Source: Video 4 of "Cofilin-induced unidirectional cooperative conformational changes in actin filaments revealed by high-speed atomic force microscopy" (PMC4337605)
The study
The authors use high-speed atomic force microscopy (HS-AFM) to watch single actin filaments and the actin-binding protein cofilin in vitro. There are no cells: purified rabbit skeletal muscle actin filaments lie on a positively charged lipid bilayer on mica, in buffer.

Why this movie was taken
It follows cofilin on filaments whose subunits should nearly all carry ADP (incubated about 30 min in 1 mM ADP with hexokinase and glucose). The buffer holds 75 nM human cofilin and 20 nM myosin subfragment-1 (S1), whose brief, tilted binding reveals filament polarity. Nothing is fluorescent: colour shows height, brighter being taller (Z-scale 0–12 nm). Added arrowheads: white, cofilin clusters; yellow, bound S1; magenta, bound S1 whose angle could not be determined. Single panel, imaged at 2 frames/s and played at 5 frames/s. No clock or scale bar is seen in the first and last frames; which end of the filament is which is not labelled there.

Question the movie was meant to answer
How does cofilin binding along an ADP-actin filament change over time, if at all, and is there any relation to filament polarity?

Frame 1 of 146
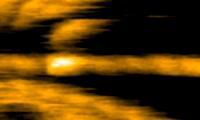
Actin filaments are two-stranded helices of polar subunits, so every filament has a barbed and a pointed end. Here most subunits should carry ADP, the state that, in other work, cofilin prefers over ATP- or ADP-Pi-actin. Cofilin wedges between neighbouring subunits along a strand and over-twists the helix. Earlier studies show that it binds cooperatively, forming clusters with a shorter helical repeat and greater height than bare actin. The experiment asks whether a cluster on such a filament grows, shrinks or stays put, and whether any growth favours one end. Myosin S1 serves as the compass, because its brief, tilted binding reveals polarity.

At this moment one filament crosses the field intact, with others lying close by on the lipid. Most of its length has a modest height with faint undulations, as expected for largely bare actin whose strands cross over periodically. One short stretch stands clearly taller. It could be a small cofilin cluster already in place or a bound S1 molecule, and no arrowhead identifies it yet. Persistence would favour a cluster, whereas disappearance within a frame or a few would favour S1. No polarity can be assigned yet, and a single frame says nothing about growth.

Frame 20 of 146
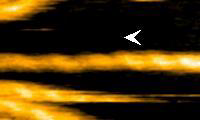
A cofilin cluster now occupies the stretch of filament beyond the white arrowhead, where a run of tall peaks extends out of view. These peaks are spaced about a quarter closer than the undulations farther along the bare actin. That fits the over-twisted helix and added height that cofilin produces, and the difference persists too long for brief S1 binding.

The first half-helix beyond the cluster edge is short too, although its crest is no taller than the rest of the bare actin. The over-twist therefore seems to spread from the cluster into bare actin. Other HS-AFM work assigned such a shortened bare half-helix to the cluster's pointed-end side (PMC11296705), which is an indirect hint of polarity here.

The tall spot seen at the start shifts along the filament and is gone about 1.5 s later, as the surroundings also change abruptly. The filament or the imaged area may have moved, so the cluster's appearance cannot be timed. Near 8.5 s an S1 projects faintly from the bare stretch for one frame, too briefly for its angle to be read. The cluster edge stays near the arrowhead over these 8 s.

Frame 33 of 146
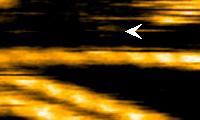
One S1 molecule briefly docks on the bare part of the filament, giving a first reading of its polarity. It projects from the side facing the neighbouring filament at the yellow arrowhead and is gone about 1 s later, while the cofilin cluster persists. Its free end seems to lean toward the cluster. In rigor-like binding, known from other work, S1 leans toward the barbed end, so the cluster would lie on the barbed side and the bare stretch toward the pointed end. That is tentative from one blurred molecule.

The cluster edge shows no net advance over these 6.5 s. Its outermost peak fades and returns, but stays beside the white arrowhead. Cofilin may be exchanging there, or further addition may be slow at 75 nM.

The neighbouring filaments shift and swing, probably because they are held loosely on the lipid. One below carries tall peaks about as closely spaced as those in the cluster, so it may be cofilin-decorated too.

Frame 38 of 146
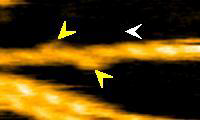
Two S1 molecules are now bound to the bare stretch, and they strengthen the polarity reading. The first docks on the side facing the neighbouring filament, between one and two half-helices ahead of the cluster edge, and stays for at least 1.5 s. The second has just appeared on the opposite side, farther from the cluster. Both free ends seem to slant toward the cluster, as expected for heads bound to one polar filament. This agrees with the previous molecule, so the cluster probably lies on the barbed side and the bare stretch on the pointed side. The second outline is broad, so its angle is less certain.

The cofilin edge stays near the white arrowhead throughout these 2.5 s, so no growth toward the pointed side is resolved yet. S1 has so far been marked only on bare actin. Cofilin and myosin heads are known to exclude each other on actin filaments (PMC5071871), but a handful of sightings is too few to show that here.

The filament bends slightly near the S1 pair. Bound heads might contribute, but loose attachment to the lipid or scanning drift could also explain it.

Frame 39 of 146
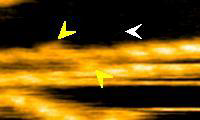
A neighbouring filament has swung up within about 0.5 s to lie beside the one we are following, closing most of the gap near the second S1. It probably peeled away from the bundle below, where a filament with tall, closely spaced peaks remains. The lipid seems to hold these filaments loosely enough for sideways motion. S1 has a single actin-binding site, so it would not be expected to crosslink the two. Chance contact or tip pushing is likelier, and movement during the scan could explain the broken thin lines beneath.

The first-docked S1, near the cluster, now merges with the newcomer, so its continued binding and tilt are hard to judge. The S1 on the free side is still visible, lasting at least two frames.

The cofilin cluster keeps its tall peaks, and its edge remains by the white arrowhead, so no growth is resolved. The newcomer also carries close-spaced tall peaks beyond the S1 pair, which may be another cofilin-decorated stretch and should not be mistaken for growth of this cluster.

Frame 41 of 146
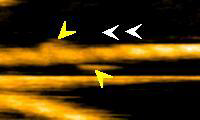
A second white arrowhead now marks a possible first step of the cofilin cluster toward the probable pointed end, but the actin beneath it does not yet look decorated. The marked crest lies about one cofilin-type half-helix beyond the edge, as it already did in earlier sharp frames, and it stands no clearly taller than bare crests farther out. The site therefore fits bare actin over-twisted by the adjacent cluster. In other work such shortening comes before cofilin fills the half-helix (PMC11296705), so this may be a site prepared for growth. A lasting rise in height would be the better sign of cofilin.

The S1 on the free side is still docked after about 1.5 s, keeping its bulge on bare actin. The neighbouring filament swings away again within this second, so the contact was transient and not a lasting crosslink. Its withdrawal leaves a thin sliver by the other yellow arrowhead, probably the S1 that had docked on the side facing it, caught in a few scan lines. Its tilt can no longer be read, so the polarity reading still rests on the earlier views.

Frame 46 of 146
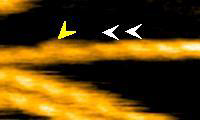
The half-helix ahead of the cofilin cluster stays over-twisted but has not clearly filled. Over these 2.5 s, its crest keeps to cofilin-type spacing near the leading white arrowhead, yet remains about as low as the bare crests farther along and well below the established cluster peaks. The next gap into bare actin is generally longer. Over-twisted but largely bare actin explains this best. A few bound cofilins cannot be excluded, because they might add too little height to stand out.

The S1 that had docked on the neighbour-facing side is gone within 0.5 s, leaving that side of the filament clear. The free-side S1 has stayed docked for about 4 s since it appeared, still seeming to lean toward the cluster, which supports the earlier polarity reading. Its bulge flattens by the end, perhaps because it is detaching or the filament has shifted beneath it. The neighbouring filament has returned to the bundle.

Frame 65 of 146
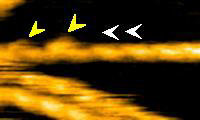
Cofilin now seems to be filling the half-helix ahead of the cluster. From about 1 s into this interval, the crest by the leading white arrowhead climbs above bare-actin height and stays there, while bare crests farther out do not change. It is still lower than the original edge peak, so occupancy is probably partial. The following bare half-helix also appears shorter than before, as if the over-twist were moving ahead of the cofilin, although bound S1 partly obscures it. Growth of this kind is gradual filling of an already twisted segment.

S1 turns over on the bare stretch, and the polarity reading firms up. The long-lived free-side molecule is gone by 3.5 s, after about 7 s bound. Two more appear on the opposite side at 3 s: one leaves within a frame, while the other, near the leading peak, stays about 2.5 s. A new free-side S1 docks at 5 s and persists for at least 4.5 s, joined by another farther out. The clearest heads lean toward the cluster. The last two sit roughly one bare half-helix apart, as expected if the helix presents similar sites to that side at each crossover.

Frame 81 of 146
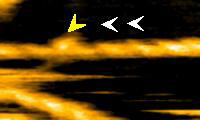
The cofilin cluster gains no second half-helix over these 8 s. The peak beside the leading white arrowhead stays above bare height but below the peaks deeper in the cluster, flickering without a clear net rise for most of the interval. That half-helix is probably only partly occupied, with cofilin binding and leaving, or waiting for enough neighbours to stabilise it.

S1 dwell times vary widely on this filament. The outer S1 leaves within about 1 s. Another docks on the bundle-facing side just ahead of the leading peak, stays at least 1 s and is gone within 2 s, so myosin can still reach actin at this boundary. The free-side S1 appears docked throughout, about 12.5 s in all unless replaced between frames. Without ATP to release it, S1 carrying ADP should bind strongly. Its free end still leans toward the cluster, supporting a barbed-side cluster.

In the last 2.5 s a faint, unmarked strand reaches from the bare stretch toward the swinging neighbour. It could be another S1 or contact smeared by scanning.

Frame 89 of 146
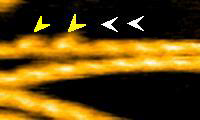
The cofilin cluster shows no new half-helix over these 4 s. Its leading peak is somewhat clearer at the end, but it stays beside the white arrowhead and within its usual flicker.

The bare stretch still accepts myosin. A tall bump first appears on top of the filament for one frame, marked as an S1 whose angle cannot be read. In the next frame an S1 projects from the free side slightly farther out and lasts at least 0.5 s; it could be the same molecule rebound or a second one. It sits about one bare half-helix from the long-lived S1, now docked for about 16.5 s unless replaced. That S1 still leans toward the cluster, supporting a barbed-side cluster; the newcomer's tilt is less clear.

The neighbouring filament steadies, then swings up to lie alongside. Its tall peaks, spaced like those in the cluster, run along nearly all its visible length, so cofilin probably covers most of it. No S1 is evident on it, consistent with cofilin hindering S1 but not proof. The faint strand between the filaments persisted even when the neighbour was sharply resolved, favouring a bound molecule, perhaps S1, over smearing; the approaching filament then obscures it.

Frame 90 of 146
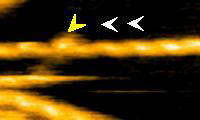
The neighbouring filament swings away within 0.5 s, so this second close contact between the filaments was also transient. It reopens a clear gap along the cofilin cluster and is caught only as thin slivers, probably because it was moving as the tip crossed it. Its own cofilin coverage cannot be judged here.

The outer S1 no longer projects sideways, but the actin crossover where it sat stays clearly taller than a bare one. It may still be bound and lying over the top of the filament, perhaps pushed there by the tip, so detachment is not shown. The long-lived S1 holds on and still leans toward the cluster.

The faint material between the filaments is visible again beneath that S1, so it probably survived the contact. It now looks like two lobes, one near each filament, perhaps separate S1 heads, though no tilt can be read.

The cofilin cluster came through unchanged: its leading peak stays by the white arrowhead, with no growth or loss.

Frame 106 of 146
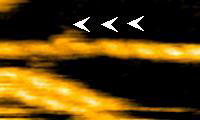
The cofilin cluster's leading half-helix continues to fill, while a second step is marked but not shown. Over these 8 s the peak by the middle position is mostly clearly taller than before, approaching the height the original edge peak had early on. A third white arrowhead appears in the last 2 s, beside the S1, about 31 s after the second. The crossover next to it lies only slightly farther from its neighbour than cluster peaks do, but it did so throughout this interval, and it is hardly taller than bare actin. Over-twisted, mostly bare actin ahead of the front fits better than a newly filled half-helix, though S1 overlaps the site.

The outer crossover returns to bare height within about 1 s, so the S1 there has gone. The long-lived S1 loses its yellow arrowhead, but its tilted projection remains, now docked for about 25 s unless replaced, and still leans toward the cluster.

The neighbouring filament swings close, then settles back into the bundle. The faint strand near the S1 still bridges much of the gap and is smaller at the end, without holding the filaments together.

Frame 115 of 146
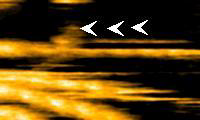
The cofilin cluster's second step toward the probable pointed end remains unsupported. The third white arrowhead persists for 4.5 s, but the crossover beside it stays near bare height and is often smeared or overlapped by the S1. The half-helix behind it keeps its raised peak until the boundary flattens at the end. Because the filament narrows abruptly and a thin sliver runs alongside it, it probably moved during the scan, so this is not evidence of cofilin loss.

Two more S1 molecules visit briefly, and their angles are unreadable. One appears as a tall bump on the bare stretch and is gone within about 1 s. The other appears as a thin sliver beside the middle white arrowhead, on the bundle-facing side, and is gone 0.5 s later. If it truly docked, S1 can touch the partly filled half-helix, perhaps through gaps in cofilin coverage, but cannot hold on.

The long-lived S1, now docked for about 29.5 s unless replaced, stands out farther but still leans toward the cluster. Its longer outline could mean that its free end is swinging or that a second molecule is present.

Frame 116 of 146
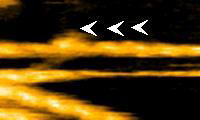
The cofilin cluster survived the moment when the filament looked flattened. Within 0.5 s the filament regains its full width, and distinct peaks return near the middle and rear white arrowheads, with more peaks deeper in the cluster. That supports filament motion during the scan, rather than cofilin loss, as the cause of the flattening. The second step toward the probable pointed end is still unconfirmed, because no separate tall peak stands out by the leading arrowhead, where the S1 overlaps the actin.

That S1 is still docked, now for about 30 s unless replaced, and leans toward the cluster. Its outline has shortened again, which fits a free end that swings about its attachment, though a second, briefly present molecule is also possible.

The upper neighbouring filament has separated from the bundle and now runs nearly parallel to this one, narrowing to a thin line probably because it moved as the tip crossed it. The faint strand between the two filaments persists near the S1, but nothing shows that it holds them together.

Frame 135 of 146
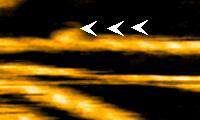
The cofilin cluster keeps the half-helix it has filled but gains no clear second one over these 9.5 s. The peak near the middle arrowhead is now about as tall as the cluster's edge peak was near the start, so that half-helix probably carries a similar cofilin load, though it still flickers. Just ahead, the actin by the leading arrowhead has close to cofilin-type spacing but remains almost as low as bare actin. That suggests over-twisted actin ahead of the front, with cofilin sparse or absent, although S1 overlaps the site. The front may be pausing there.

That S1 is still docked after about 39.5 s, unless replaced, and leans toward the cluster, again placing the bare stretch on the probable pointed side.

The faint strand between the filaments lasts another 2.5 s, then disappears as the neighbour swings back to the bundle, and it does not return when the neighbour approaches again. It had been visible for more than 20 s, so it was probably a bound molecule that detached or was carried away, too weak to hold the filaments together.

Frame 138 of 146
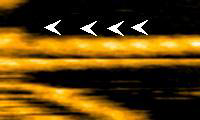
The filament has probably slid lengthwise toward its bare side, carrying the cofilin cluster with it, so the sudden advance of the cofilin-type pattern is not good evidence of growth. The marked S1 was still in place 0.5 s into the interval, as a fourth white arrowhead appeared. In the next 0.5 s it vanishes, and a similar tall bulge appears about two cofilin-type half-helices farther toward the probable pointed end. The gap from that bulge to the first cofilin-type crest is the same as the gap from the old S1 to the front peak. Shifting the earlier pattern by one to two half-helices reproduces the new one better than leaving it in place does. The crest heights are less clear about the distance than the bulge is.

If the filament had stayed put, the S1 would have had to leave, a new bulge to bind, one half-helix to fill and the next to over-twist, all within about 0.5 s. Such fast filling seems unlikely at 75 nM, after one half-helix took tens of seconds, but it cannot be strictly excluded. The neighbouring filament also swings alongside, showing how loosely these filaments are held.

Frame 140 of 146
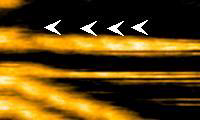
The longer cofilin-type pattern lasts another second. It blurs after 0.5 s, when the filament narrows, probably because it moved during the scan. It then returns with tall peaks near the two rear arrowheads and a weaker one by the next, all at close to cofilin spacing. That rules out a one-frame flicker, but not sliding, because a filament that slid and settled would look the same. The tall, unmarked bulge farther toward the probable pointed end also stays. It could be the earlier S1, carried along, or another molecule, and its tilt cannot be read.

The front is less convincing. The low rise nearest the leading arrowhead lies noticeably farther from its neighbour than the cluster peaks lie from one another, closer to bare-actin spacing. Cofilin there is probably sparse or absent, so a full step to that site is not shown.

The neighbouring filament swings away again, reopening the gap, so this contact too was transient and leaves no sign of a crosslink.

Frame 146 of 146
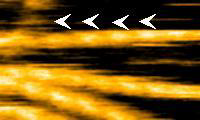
The cofilin-type pattern still reaches the four white arrowheads at the end, but this does not show a fresh extension toward the probable pointed end. For much of these 3 s the filament is mobile and partly smeared. In the last sharp frame the crests by the three rear arrowheads are tall and closely spaced, whereas the leading crest is much lower and its gap is somewhat longer than theirs. That leading gap varies from frame to frame. Over-twisted actin with little cofilin would look like this, and the earlier jump could have placed an unchanged front here by sliding.

The neighbouring filament swings close and returns to the bundle without a lasting link, its tall, close peaks again fitting extensive cofilin coverage.

Over the whole movie, the best-supported growth is one half-helix toward the side S1 marked as pointed. That segment was short before it became tall, then rose gradually over tens of seconds, which fits cofilin binding cooperatively to actin already over-twisted by its neighbour. The later advance is probably sliding in large part. The cluster's far end stayed out of view, so growth toward the barbed end was not tested.

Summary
Cofilin prefers ADP-actin (PMC5945598); in other work it over-twists and thickens the filament, making further binding nearby more likely. Here a cofilin cluster with tall peaks, about a quarter closer than bare actin crossovers, was in view from 1.5 s. The first bare half-helix beyond its edge was short too, but no taller than bare actin. A second cluster arrowhead marked it at 19.5 s. Its crest rose above bare height only from about 23.5 s and climbed gradually, until by about 55–67 s it was nearly as tall as the edge peak had been at first. The next half-helix also shortened but stayed close to bare height, so the second step marked at 51 s is not shown. At 68 s the pattern jumped along the filament, S1 bulge apparently included, probably mainly by lengthwise sliding. S1 docked mainly on bare actin, for under a second to possibly 40 s, usually leaning toward the cluster. Neighbouring filaments swung close repeatedly; a faint strand lay between two of them for over 20 s without holding them together.

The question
The movie answers it partly. The cluster lengthened by one half-helix, gradually, with no sustained retreat of the front. Frames 40–136 hold that evidence: the marked crest is low at frames 40–46, higher by 48–65 and tallest after 103. Frames 103–136 do not establish a second step, and frames 137–146 fit sliding better than growth. S1 leaned toward the cluster in frames 22, 38, 56, 89 and 116. Since rigor-like S1 leans toward the barbed end, this growth ran toward the pointed end. The short bare half-helix ahead of the edge agrees, since other HS-AFM work assigned it to that side (PMC11296705). The cluster's far edge remained out of view, so the movie cannot show that growth occurs only in that direction. It also follows just one filament.

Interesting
1. The half-helix ahead of the cluster was short for over 20 s before it became tall, and the next one shortened as the first filled. Over-twist may run ahead of cofilin and prepare its binding sites, as proposed in other work (PMC11296705). Confidence is moderate for the order in the first half-helix, low for the second, which S1 overlaps. Test: combine HS-AFM with single-molecule fluorescent cofilin, or use cryo-EM of boundaries.

2. One S1 sat just ahead of the front from about 27.5 to 67.5 s, and the half-helix beside it stayed low. S1 may act as a roadblock, since myosin and cofilin exclude each other on actin in other work (PMC5071871), or growth may simply be slow. Confidence is low, because S1 hides part of the site and the filament then probably slid. Test: compare front speeds across S1 concentrations, with a fixed mark on the filament.

3. A neighbouring filament carried cofilin-type peaks along nearly all its visible length (frame 89), while the followed one was only partly covered. Nucleation timing, or local nucleotide or surface attachment, may differ. Confidence is moderate for the coverage. Test: follow many filaments from cofilin addition, varying ageing time and lipid charge.

